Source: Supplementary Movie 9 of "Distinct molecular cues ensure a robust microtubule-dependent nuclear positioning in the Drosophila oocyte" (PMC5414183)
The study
The authors film living, dissected Drosophila egg chambers cultured in a micro chamber, and use lasers and genetics to ask what forces act on the oocyte nucleus around stages 6 to 7, when it normally relocates from the posterior to the anterior side of the oocyte.

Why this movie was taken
It belongs to a set in which a two-photon femtosecond laser (860 nm) was aimed at different regions of the oocyte cytoplasm before nuclear migration, to disrupt microtubules locally. Here the target was the region between the nucleus and the anterior cortex. Fs(2)Ket-GFP (green) labels the nuclear envelope; PH-PLCδ1-RFP (red) labels the plasma membrane. Single panel; the printed clock runs from 0.00 to 12.00 h; scale bar 10 µm. Long-term imaging was by spinning disk confocal. The exact frame interval, whether frames are projections, and whether the first frame precedes the pulses are not stated. The axes are not marked in the frames.

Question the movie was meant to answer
After ablation between the nucleus and the anterior cortex, what happens to the position of the oocyte nucleus over the following hours?

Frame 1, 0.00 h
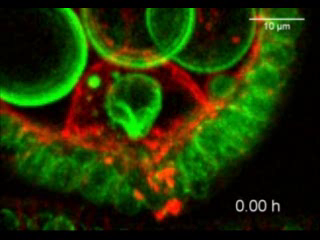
The oocyte sits at the posterior of the egg chamber, bordered by nurse cells with huge polyploid nuclei and by the follicular epithelium, so anterior is toward the nurse cells. Fs(2)Ket-GFP, the fly importin-β, outlines the nuclei, and PH-PLCδ1-RFP marks the oocyte membrane. Around stages 6 to 7 the nucleus normally moves to the junction of the anterior and lateral membranes, where it helps set the dorsal side through Gurken. Earlier work showed that microtubules growing from centrosomes behind the nucleus can push and indent it. Cutting microtubules ahead of it asks whether pulling from the anterior cortex is also required: a nucleus that depends on pulling should stall, while a pushed one should still advance.

The nucleus has not reached an anterolateral corner. It lies centrally and, about 10 µm across, nearly spans the shallow oocyte, so it is already close to the anterior membrane. Its envelope is rounded anteriorly but folded and drawn into a Ket-rich tip posteriorly. That asymmetry fits force acting from behind, though folding or laser stress could also produce it. Microtubules are unlabelled, so their loss cannot be confirmed. The bright clumps in the posterior epithelium could be damaged cells or membrane-rich polar cells, and this frame does not separate these.

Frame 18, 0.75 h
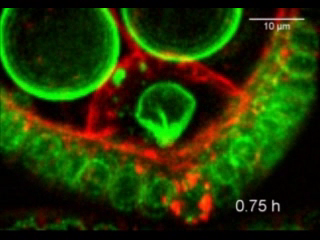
The oocyte nucleus has not advanced in these 45 minutes. If anything, it lies farther from the anterior membrane: the gap ahead of it has opened from about 1-2 µm to roughly 4 µm, and its centre has dropped by about 2 µm relative to a line joining the two anterolateral corners. Its sideways shift is shared by the nurse-cell nuclei and follicle cells, so the whole chamber moved. In other oocytes the nucleus starts near the anterior membrane and becomes central before it migrates (PMC10814754), so this is probably that centring step rather than lost anterior pull. The oocyte outline also looks slightly deeper, and one nurse-cell nucleus has left the plane, so growth or a new focal level could contribute.

The Ket-labelled envelope stays rounded anteriorly, but its looped posterior fold becomes a narrow groove rising from a broader Ket-rich cap. Persistent posterior indentation is what microtubules pushing from behind would probably produce, though the envelope may simply be seen at another level. An oocyte that has not begun migration says nothing yet about whether pulling is needed.

The PLCδ1-rich clumps now surround cells at the posterior pole, which favours polar cells over debris.

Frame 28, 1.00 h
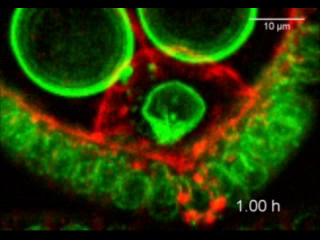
The oocyte nucleus still has not begun a clear advance. It moves sideways by about as much as the oocyte corners and polar cells, so the chamber carries it along. Its anterior gap stays at roughly 3-4 µm, so the earlier widening has not continued, which argues against steady backward drift. The posterior tip may sit slightly farther from the posterior cortex, but by 1 µm or less, and that cortex also looks deeper and more angular.

The envelope's posterior side changes more: the single groove gives way to a broad, jagged Ket-rich cap with short spikes and a spot inside the nuclear outline. Several shallow, shifting indentations from microtubules behind the nucleus would probably look like this, though rotation or another optical level could too.

Ket-positive bodies persist in the cytoplasm near the nurse-cell border. They are possibly annulate lamellae, stacked membranes bearing pore proteins, which are common in fly oocytes.

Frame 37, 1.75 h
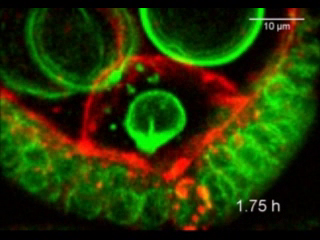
The oocyte nucleus still makes no anterior advance. Its anterior gap grows from about 3.5 to 5.5 µm, mostly by 1.50 h, correcting my view that the widening had stopped. Yet the tip stays roughly 2-3 µm from the posterior cortex while the oocyte deepens by 2-3 µm along this axis, so the anterior membrane is probably separating from a nucleus that keeps its posterior position. Growth could do this, but overlapping nurse-cell envelopes suggest that the plane or depth sampled has also changed. The nucleus shifts sideways perhaps 1-2 µm more than the oocyte corners, too little to call directed migration.

The jagged envelope resolves into one Ket-rich groove, which persists from 1.25 to 1.75 h above the posterior cap. A stable, focused indentation fits sustained pushing from behind better than the several shifting dents I suggested, although a fixed fold would look the same. If there is a push, it is not yet moving the nucleus forward.

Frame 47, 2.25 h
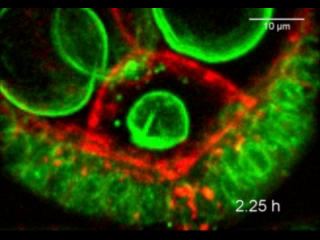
The oocyte nucleus still has not advanced: its envelope changes, but not its place along the anterior-posterior axis. The anterior gap is 5.5-6.5 µm, little more than before, and the posterior side stays about 2-3 µm from the cortex. Between the oocyte corners it also stays put to within about 0.5 µm, so the small sideways shift I noted earlier has neither grown much nor reversed. It is too small to call the start of migration.

The Ket-rich posterior tip flattens into a broad base, and the groove, lengthening from about 3 to 4-5 µm, tilts by roughly 25° away from the oocyte's axis. Most of the tilt is present by 2.00 h. The nucleus may have rotated with a fixed fold, or microtubules behind it may now be pushing from a different angle; flattening suggests rotation is not the whole story. Nurse-cell envelopes change profile too, so a new sampled depth remains possible. A deeper indentation without advance would mean that any push is deforming the envelope rather than moving the nucleus.

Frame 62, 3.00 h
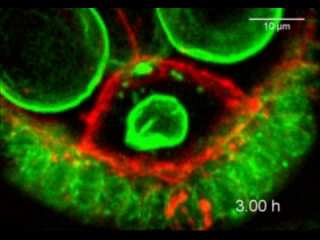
The oocyte nucleus keeps its central place, but it may be turning there. Its anterior gap holds at about 6 µm and its sideways position between the oocyte corners barely changes, while the posterior gap widens by 1 µm at most, too little to count as advance.

The groove tilts from roughly 25° to 40° off the axis, nearly all between 2.50 and 2.75 h. The Ket-rich cap now ends in a corner on the side near the groove's base, and Ket-positive bodies ahead of the nucleus shift in the same turning sense, including, possibly, one that had lain beside it. That makes rotation with a fixed fold more likely than I judged earlier. Off-centre pushing by microtubules could supply the torque and flatten the envelope into its more angular outline. However, the overlapping nurse-cell envelopes resolve into one profile and the oocyte corners spread, so a rolling chamber or new depth could mimic this. Oocyte nuclei oscillate around a central position before they migrate (PMC10814754). Three hours without advance may therefore simply precede migration, and it does not show that pulling was lost or that the nucleus is blocked.

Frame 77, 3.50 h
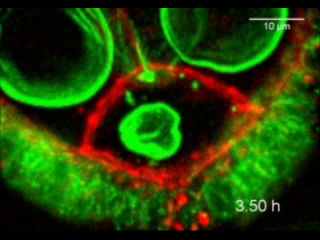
The oocyte nucleus still does not advance, but it is now more clearly turning in place. The anterior gap stays near 6-6.5 µm and the posterior gap near 2.5-3 µm. The envelope groove swings from about 40° to nearly crosswise, mostly after 3.25 h, while the Ket-rich cap spreads from the posterior side onto one flank.

By 3.25 h the envelope has also gained a notch on its opposite anterior shoulder, and by 3.50 h the notch sits at mid-flank. Groove, cap and notch all move in the same sense, which supports rotation over a new sampled depth alone.

The nucleus shifts only about 0.5-1 µm sideways, away from the notched flank. Microtubules pushing at the notch could cause both, so any push may no longer come only from behind. A soft envelope buckling as it turns is also possible, and one nurse-cell nucleus becomes slightly concave too. So small a shift is within what oocyte shape or a new plane could produce, and within the wandering expected before migration, so I would not call it migration yet.

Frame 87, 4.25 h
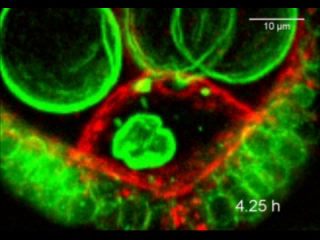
The oocyte nucleus wanders toward one side and partly back, without advancing, and the turning I described does not continue in a simple way. By 4.00 h its centre lies about 2 µm nearer one anterolateral corner than at 3.50 h, and its gap to the membrane on that side falls from about 5 to 3.3 µm; by 4.25 h it has returned by roughly 1 µm. Such a brief excursion fits the oscillation around a central position that precedes migration in other oocytes (PMC10814754). Its anterior gap measured from the apex stays near 6 µm.

The flank notch is back on the anterior shoulder by 3.75 h, opposite to its earlier movement, and by 4.00 h a Ket-lined fold runs inward from it. The Ket-rich cap again lies mainly posteriorly. The nucleus may have rocked back, or a new fold may have formed; my case for steady rotation is therefore weaker. Another nurse-cell nucleus and sharper follicle-cell outlines also show that the sampled depth changed.

If microtubules make this dent, they would be pressing from the anterior side and opposing advance. Buckling of a soft envelope remains equally plausible, since neither microtubules nor centrosomes are labelled.

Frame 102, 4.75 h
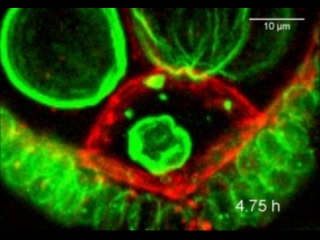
The oocyte nucleus swings back toward the middle and still does not migrate anteriorly. Its anterior gap is about 6-7 µm and its posterior gap about 1-2 µm, so it remains close to the posterior cortex. Relative to the oocyte corners it moves sideways by just over 1 µm, mostly after 4.50 h, so the excursion that peaked at 4.00 h is now largely undone. That excursion was wandering around a central position, not the start of migration.

The Ket-rich cap moves from the posterior side onto the flank opposite the notch, and Ket-positive bodies ahead of the nucleus shift in the same turning sense, which suggests that nucleus and cytoplasm are turning together. But the notch stays on the anterior shoulder, although its inward fold disappears by 4.50 h. A rigidly rotating nucleus would carry the notch along. Either a local force, possibly from microtubules, keeps denting the envelope there, or these are different sections through a folded envelope. The nurse-cell envelopes also change from crossing outlines to converging folds, so the second is hard to exclude.

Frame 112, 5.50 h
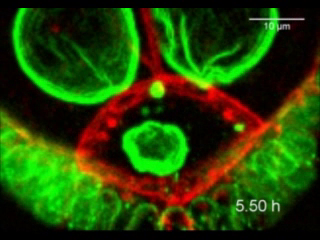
The oocyte nucleus stays central. Its anterior gap remains about 7-7.5 µm and it holds its sideways place between the oocyte corners to within about 1 µm. The posterior gap recovers to roughly 2.5-3 µm, but the oocyte deepens and widens by 1-2 µm, so growth or a new sampled depth explains this better than advance.

The envelope changes more. By 5.00 h the shoulder notch has gone and the Ket-rich cap is back on the posterior side; by 5.50 h the outline is scalloped by several shallow dents. This weakens my idea of a local force holding the notch. Ket-positive bodies on both sides of the nucleus shift in the sense opposite to the cap, so I no longer think nucleus and cytoplasm turn together.

Nurse-cell envelopes refold over the same period, including folds converging near the oocyte border. Folding is therefore not unique to the oocyte nucleus and is poor evidence of pushing on its own. Shifting microtubule contacts or a soft, buckling envelope both remain possible.

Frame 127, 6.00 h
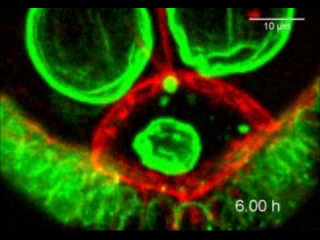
The oocyte nucleus is still held in place after six hours, while smaller bodies around it move. Its anterior gap stays near 7.5 µm, its posterior gap near 3 µm, and it travels sideways only as far as the oocyte corners.

The two Ket-positive bodies ahead of it separate from roughly 2.5 to 5 µm, and one beside it shifts inward by about 1.5 µm. Unless the plane has changed, these independent moves suggest local transport or jostling, and a cytoplasm fluid enough for small bodies to move.

The envelope's scalloped dents are gone by 5.75 h, leaving a smoother outline enclosing Ket-rich folds. By 6.00 h the thick cap also covers one flank. Such rapid turnover gives little sign of a sustained push from one direction. The neighbouring nurse-cell nucleus also exchanges converging folds for a wavy double contour, so soft envelopes or a new sampled depth could explain both nuclei.

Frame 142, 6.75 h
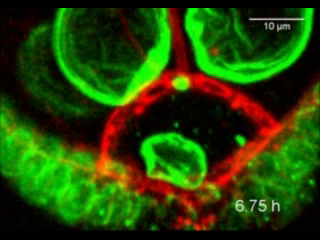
The oocyte nucleus now moves, but away from the anterior apex. Its anterior gap grows from about 7.5 to 9.5-10 µm and its posterior gap closes, so one side of the envelope lies flat against the membrane facing the follicle cells, a few micrometres to one side of the polar cells. Most of this happens between 6.25 and 6.50 h. The bright Ket-positive body stays at the anterior membrane, and the nucleus moves sideways only about as far as the oocyte corners.

This step alone does not look like a push straight ahead. Lost anterior restraint, pushing from the anterior side or cytoplasmic drift could cause it. It need not be a failure, however: in other oocytes the nucleus often first meets the anterior or lateral membrane and then slides along it to its final corner (PMC10814754). The lateral Ket body also shifts posteriorly by roughly 1.5 µm, so drift, or a tilted section, may contribute. The polar-cell outlines give way to PLCδ1-rich clumps and another nurse-cell nucleus appears, showing that the sampled depth changed.

The envelope gains an angular posterior flank and a diagonal fold. Contact with the cortex could produce the flattening, but the flank was already notched at 6.25 h, before contact. A nurse-cell envelope also flattens against the oocyte border.

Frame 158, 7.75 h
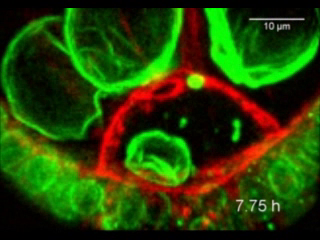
The oocyte nucleus now slides toward one anterolateral corner, along the membrane that faces the follicle cells. From 7.00 to 7.75 h its centre comes about 2.5 µm nearer that corner, and its clearance from the sloping membrane ahead falls from roughly 5.5 to 3.5 µm. The sloping membrane borders a nurse cell, whose dented nucleus now comes into view just outside it, so it belongs to the anterior side. Because the follicle-facing membrane rises toward the corner, the nucleus also regains about 2 µm along the anterior-posterior axis, relative to a line joining the two corners. The move is as large as the excursion at 4.00 h, but this time the nucleus is against the membrane.

In other oocytes nuclei can reach the corner along the lateral membrane (PMC10814754), so this could be the start of that route, although the earlier excursion reversed. Microtubules pushing from the far side, a pull from the corner or cytoplasmic flow could each drive it. The bright body opposite first moves anteriorly, then partly back, without following the nucleus, which argues against simple bulk drift.

The angular flank rounds by 7.00 h, leaving a dome over a flat, Ket-rich folded base, probably shaped by cortical contact. A changing depth may exaggerate the shift.

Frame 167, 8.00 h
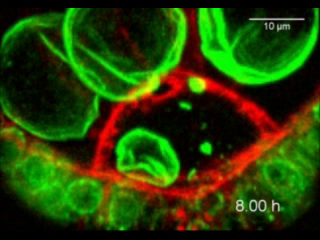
The oocyte nucleus continues along the follicle-facing membrane toward the near anterolateral corner. Its centre comes about 1 µm closer to that corner, and its clearance from the sloping, nurse-cell-facing anterior membrane narrows by about 1 µm, to roughly 2 µm. The movement of the last hour is therefore sustained in one direction, unlike the earlier wandering, and is best read as migration along the lateral route. The distance from its top to the Ket-positive body at the anterior apex shortens by about 1 µm, but that body also shifts posteriorly, so it is a poor reference.

The basal folds keep nearly the same pattern, so the nucleus is probably sliding rather than rolling. Its shallow anterior dent smooths into a slanted dome. A Ket-positive body now lies apart from its trailing flank; if this is the faint one that touched it before, the nucleus moved without it, further evidence against simple bulk drift. Pulling from the corner or microtubule pushing from the opposite side both remain possible. The larger lateral body seems to move several micrometres toward the nucleus, though its identity is uncertain. Nurse-cell envelopes refold too, so a depth change may contribute.

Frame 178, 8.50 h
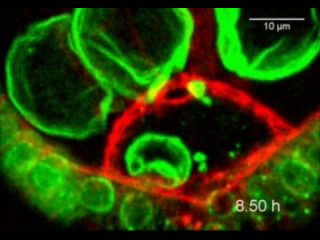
The oocyte nucleus pauses on its way to the near anterolateral corner and stays against the follicle-facing membrane. Its centre keeps its distance from that corner, about 10.5 µm, and its gap to the sloping, nurse-cell-facing anterior membrane stays near 2 µm. Its top remains roughly 6.5 µm from the Ket-positive body at the anterior apex. The slide has stopped for now, but unlike the excursion at 4.00 h it has not reversed.

By 8.25 h the envelope's basal folds merge into a broad Ket-rich arch bulging into the nucleus, with a small loop beside it, probably a tubular fold in cross-section. Both persist at 8.50 h. Microtubules pressing from behind could make this dent, but without advance; buckling against the cortex, or a new depth, would look similar. A neighbouring nurse-cell envelope also becomes jagged.

The small anterior Ket body meets the larger one, while lateral bodies regroup beside the nucleus. Their identities are uncertain, so the approach I described at 8.00 h was not reliably sustained. These bodies remain mobile around a stationary nucleus.

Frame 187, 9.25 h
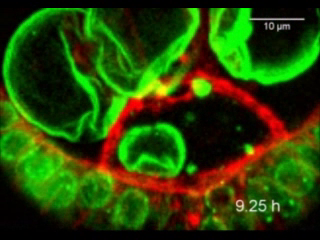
The oocyte nucleus settles deeper into the anterolateral corner it slid toward. Its gap to the sloping, nurse-cell-facing anterior membrane narrows from about 2.4 to 1 µm, mostly after 9.00 h. Its centre first drifts back by less than 1 µm and then returns, ending no farther from the corner than before, so most of this closing may come from shape and section: the cortex beneath the nucleus rises and the oocyte becomes slightly shallower. The nucleus is holding what it gained rather than clearly moving on.

The broad Ket-rich arch sharpens into a thin, peaked fold by 9.00 h and the neighbouring loop disappears, while a small notch forms in the anterior envelope. With dents on opposite sides, a soft envelope buckling in a confined space is at least as likely as microtubules pushing from behind. A nurse-cell envelope also folds deeply by 8.75 h, and others press against the oocyte's anterior border.

Ket-positive bodies keep redistributing: one reaches the posterior cortex near the far corner, while the nucleus stays put.

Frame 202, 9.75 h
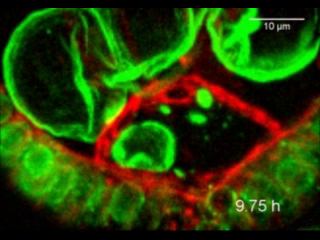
The oocyte nucleus reaches the anterior membrane beside the anterolateral corner. Relative to the oocyte corners it moves by just under 1 µm, enough to close the remaining gap to the sloping, nurse-cell-facing membrane by 9.50 h, and its centre then lies about 9.5 µm from the corner. Its base stays on the follicle-facing membrane, so it now touches both membranes that meet there. Contact with both is what completes the lateral route in other oocytes (PMC10814754), and the whole slide from 7.00 h took about two and a half hours.

The envelope loses its anterior notch by 9.50 h, and its thin peaked fold becomes a compact, Ket-rich arch. By 9.75 h the flank facing the anterior membrane is slanted alongside it, with a thickened patch, probably from contact, which favours confinement and buckling over sustained pushing.

Ket-positive bodies appear anteriorly and one leaves the plane near the far corner, while nurse-cell envelopes also change profile, so the sampled depth probably shifted. The body beside the trailing flank moves with the nucleus, so local cytoplasmic drift may contribute more than I allowed earlier.

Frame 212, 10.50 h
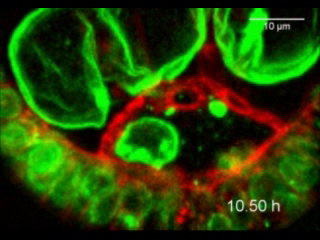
The oocyte nucleus stays wedged in the anterolateral corner, between the nurse-cell-facing anterior membrane and the follicle-facing cortex. Its anterior gap narrows by about 1 µm at most, but the oocyte becomes roughly 2-3 µm shallower as its posterior cortex rises, and the nucleus keeps its place, about 9.4 µm from the corner. A changing outline or section explains the narrowing better than further migration. Follicle-cell signal appears inside the far cortex by 10.50 h, consistent with a more oblique or shallower section.

The envelope flank overlaps the PLCδ1 signal from 10.00 to 10.25 h, so contact is close, although blurring could add to the overlap. By 10.25 h a short Ket-rich tip projects from the posterior trailing corner, and by 10.50 h several folds line the base. An outward tip is not what pushing from behind would make; a crumpling envelope, or local traction, fits better. The Ket body beside that corner has gone by 10.25 h, so it may have joined the tip or left the plane. The weak case for drift carrying both is therefore no stronger.

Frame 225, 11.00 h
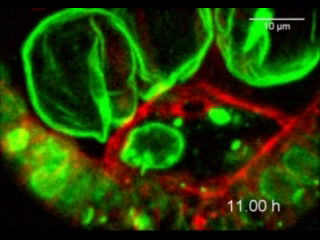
The oocyte nucleus holds its place beside the anterior membrane at the corner. Its sideways shift of about 1 µm is shared by the near oocyte corner, and its anterior gap changes by less than 1 µm. By 11.00 h its base no longer lies flat on the follicle-facing cortex, which sits about 1 µm lower relative to it, while follicle-cell signal inside the far cortex fades. A less oblique section, or cortex receding from a stationary nucleus, explains the gap better than movement. Nuclei that have finished migrating are normally kept in place (PMC10814754), and this steadiness fits that.

The envelope becomes rounder as its Ket-rich basal mounds shrink to a granular patch toward the near corner. A thin spike about 1 µm long now points from that patch toward the cortex. The 10.75 h tip lay closer to the trailing side, so the attachment shifted or a new spike formed. A membrane tether pulled out by local traction could look like this, as could a fold seen edge-on. The neighbouring nurse-cell envelope gains a lobe against the oocyte border after 10.75 h, so a depth change remains likely.

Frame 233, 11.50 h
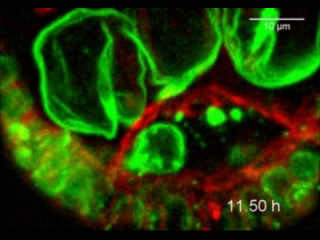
The oocyte nucleus stays wedged against the anterior membrane in its corner, while the tissue around it shifts. The nurse cells and anterior membrane shift sideways by about 2 µm, while the nuclear centre moves only about 0.6 µm. Much of that lag comes from shape: by 11.25 h the trailing flank has drawn in and turned slightly concave, making the envelope narrower, taller and squarer. By 11.50 h the flank is straighter and the top rounder. Compression in the corner, or a pushing contact that soon faded, could do this.

The basal spike shortens by 11.25 h and is gone by 11.50 h, while the Ket-rich patch spreads up the flank facing the corner. A retracting tether remains possible, but a transient fold fits as well. The nuclear base nears the follicle-facing cortex again as that cortex blurs and the oocyte becomes about 2 µm shallower, so a more oblique section probably contributes.

Ket-positive bodies still rearrange: a faint anterior one brightens and a posterior one disappears, by movement or changing depth. A mobile cytoplasm therefore still surrounds a nucleus that keeps its place.

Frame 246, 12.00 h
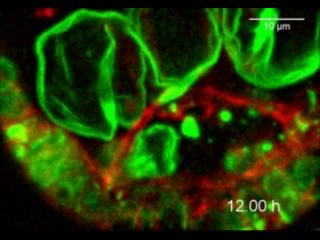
The oocyte nucleus ends the recording at an anterolateral corner. PLCδ1 shows the border between nurse cell and follicle cells meeting the oocyte there, so the nucleus lies where the anterior membrane meets the follicle-facing one, the normal destination of migration. If the pulses did cut microtubules, continuous pulling from ahead was not needed for this; regrowth over these hours remains possible. With no marker such as Gurken, the movie does not show whether this corner will become dorsal.

In this last half hour, the nucleus shifts about 1 µm together with the near corner, so it is holding its place. The large Ket-positive body travels roughly 5 µm toward the nucleus, mostly after 11.75 h, and stops at its trailing shoulder, while a smaller one follows only partly. Directed transport or local flow could do this. The trailing envelope becomes double-contoured, through folding or a new sampled depth, which the changing far cortex also suggests.

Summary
The oocyte nucleus is thought to be pushed by microtubules, partly from centrosomes behind it. In other oocytes it first leaves the anterior membrane for a central position, oscillates there, then moves to an anterolateral corner in about two hours, often by sliding along the anterior or lateral membrane (PMC10814754). This movie fits that sequence. At 0 h the Ket-labelled nucleus is close to the nurse-cell border, with a folded posterior tip. By 3 h it is central, with about 6 µm free ahead of it. It turns, refolds and wanders, including a 2 µm excursion toward one corner that peaks at 4.00 h and is undone by 5 h. Between 6.25 and 6.75 h it drops onto the follicle-facing membrane. From 7.00 h it slides along that membrane, mostly by 8.00 h, pauses, and touches the sloping nurse-cell-facing membrane at 9.50 h. The distance from its centre to the near corner is 13.5-14 µm at 0, 6 and 7 h, about 10.5 µm at 8.00 h and 9.5 µm from 9.50 h. It then holds its place to 12 h. Changing depth limits all distances, and microtubules are unlabelled.

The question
The nucleus still migrates. After pulses aimed ahead of it, it spends about 7 h near the centre, then moves to an anterolateral corner along the follicle-facing membrane and stays there. This fits pushing and argues against a lasting need for anterior pulling. The movie does not show that microtubules were cut or stayed cut. In a companion movie of the same study (Supplementary Movie 4), pulses ahead of the nucleus lowered the microtubule signal there by nearly half; it recovered only partly within the next few minutes and the nucleus did not visibly move. Regrowth long before 7 h is therefore plausible and could restore pulling. An oocyte filmed for the lateral route with no stated ablation (Supplementary Movie 11) waited about 2 h, then reached its corner in about 2 h. The longer wait here may reflect a younger start, the ablation or culture, and one chamber cannot separate these.

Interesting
1. Nurse-cell envelopes, mostly smooth at 0 and 3 h, carry converging folds by 4-4.75 h and are deeply folded by 9 h. The same folding appears in Supplementary Movie 11, so ablation is not required. Growth-stage changes, osmotic or light stress, or cytoskeletal forces could do this. I am sure of the folding, but not of its cause. Filming unablated chambers with little light would test it.

2. The nucleus pauses near the centre for hours, touches the follicle-facing membrane, then slides to one corner. A late switch in microtubule or centrosome position, or regrowth, could release it. I am fairly sure of the slide, which the distance to the corner and the gap to the anterior membrane both show. Filming labelled microtubules and centrosomes, and cutting again behind or ahead at 7 h, would separate these.

3. Ket-positive bodies move independently of the nucleus, and a large one travels about 5 µm to its trailing side after 11.5 h. They may be annulate lamellae, pore-bearing membranes known from oocytes and early embryos (PMC4967450), carried by motors or flow. Their identity is a guess. Nucleoporin labelling, electron microscopy and fast tracking with motor inhibition would test this.

